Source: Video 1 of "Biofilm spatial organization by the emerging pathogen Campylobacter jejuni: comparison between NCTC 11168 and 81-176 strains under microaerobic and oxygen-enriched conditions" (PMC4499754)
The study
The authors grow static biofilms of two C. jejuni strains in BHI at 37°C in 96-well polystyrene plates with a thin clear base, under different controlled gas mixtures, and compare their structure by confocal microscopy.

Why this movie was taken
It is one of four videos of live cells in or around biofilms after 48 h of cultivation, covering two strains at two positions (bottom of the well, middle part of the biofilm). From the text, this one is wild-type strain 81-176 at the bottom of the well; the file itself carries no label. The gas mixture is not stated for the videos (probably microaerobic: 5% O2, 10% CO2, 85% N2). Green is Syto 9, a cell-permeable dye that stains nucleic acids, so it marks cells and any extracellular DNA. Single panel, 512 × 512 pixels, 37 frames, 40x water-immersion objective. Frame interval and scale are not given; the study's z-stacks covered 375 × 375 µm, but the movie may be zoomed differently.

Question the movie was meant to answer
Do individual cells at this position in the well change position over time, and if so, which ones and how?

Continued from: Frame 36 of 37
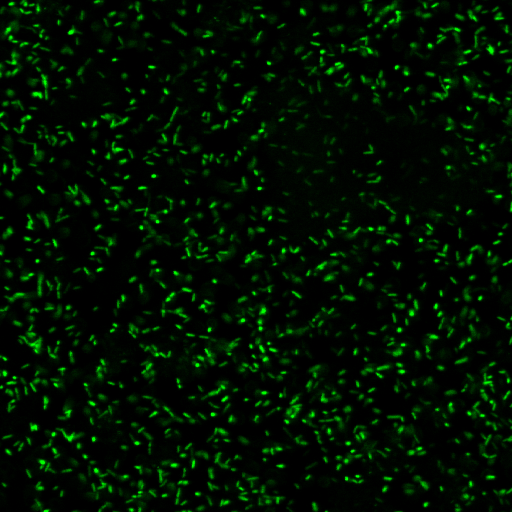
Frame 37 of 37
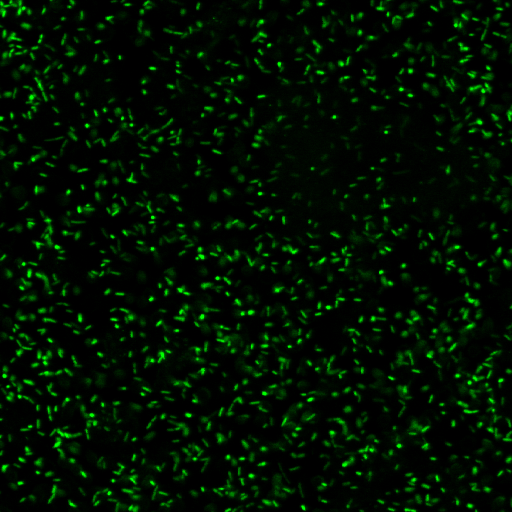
Most 81-176 cells at the base are still mobile in the last frame: nearly every rod is again replaced, without a common heading, while a small held or slowed minority remains. In the lower left, the kinked curve keeps its place for another frame and flattens into a longer string, so a flexible chain or small adherent cluster is likely. Nearer the upper left edge, the second long string also stays near its previous place and tilts.

The filament left of the sparse area now lies at a shallower angle, displaced by about two rod lengths, so it has probably slipped a loose hold once more. The bright compact cell at that area's left edge is slightly displaced too, but the compact cell toward the middle keeps its place to the end. The long rod at the upper right margin has no secure continuation.

Over the movie, the round body right of the lower centre never moved, the grainy patches stayed fixed, and the sparse area and its faint haze persist, while no lasting dense microcolony is evident. Flagellar swimming with exchange through the focal plane probably dominates, although speed and individual paths remain unmeasurable for most cells.

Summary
Campylobacter jejuni 81-176, after 48 h, forms a loose, mobile population at the base of the well, with a few held cells and little sign of a bound film. From other work, the flagellar filament is needed for attachment, motility speeds biofilm formation, and extracellular DNA comes later (PMC4148357). In frame 1, Syto 9-stained rods looked like a settled carpet, but nearly all were replaced between consecutive frames, throughout the movie. Within a third of a rod length, about 17% of cells have a counterpart in the next frame, against 13–14% expected by chance. Crowding rose only about 5%, there was no common heading, and fixed features did not drift, which argues against bulk flow. Swimming with exchange through the focal plane is the likeliest cause; free swimmers reach about 25 µm/s in broth (PMC7332011). Brownian motion could contribute.

Tight groupings usually dissolved within one frame. What stayed was a round body right of the lower centre (all 37 frames), a compact spot near the top right corner, several grainy patches, and the sparse area with its faint haze. The frame interval is unknown, so times are frame numbers only.

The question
Individual cells do change position: most rods are replaced between consecutive frames, throughout the crowded regions and, less completely, in the sparse area. A minority behaves otherwise. Some cells are held: a compact cell in the sparse area (frames 22–37, dimmer before), one at its upper edge (from about frame 12), and one on its right that stayed for several frames, tipped from end-on to flat by frame 23 and left by frame 24. Others are slow: one filament, about four rod lengths long, entered at the top edge in frame 16, moved to the upper left, paused and pivoted in frames 26–30, then crept toward the sparse area and was still followed in frame 37. A second long string near the left edge (28–37) and one in the lower left (34–37) also stayed near their places.

How the mobile cells travel is not resolved. They move too far between frames to follow, so paths, speeds and the share leaving focus cannot be measured, and swimming is inferred.

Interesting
The sparse area outlasts its occupants, and its image changes about a third as completely remembered as unchanged cells would give in neither region, but three times better than in the crowd: frame-to-frame correlation is about 0.13 there and 0.04 in the crowded lower regions. With its fixed haze, this suggests a thin cushion of matrix or residue that keeps swimmers out and slows those inside. A raised or poorly adhesive patch, or optical shading, is not excluded. Z-stacks, reflection imaging and matrix stains would separate these.

Long strings move more slowly than short rods. They may be filaments, which C. jejuni forms in stationary phase (PMC4485223), undivided chains, or trains of cells joined by their flagella (PMC4519771). That they are slow is clear for one filament and likely for others; drag versus tethering is open. Faster imaging with a membrane dye, and tracking speed against length, would test this.

The base shows nearly steady crowding, rapid turnover and no lasting dense microcolony, so attachment there may be in balance with detachment, or most cells may never bind. Turnover is clear; the balance is a guess. Gentle washing, photoactivatable labelling and comparison with paralysed-flagella mutants and killed cells would distinguish binding, swimming and Brownian motion.

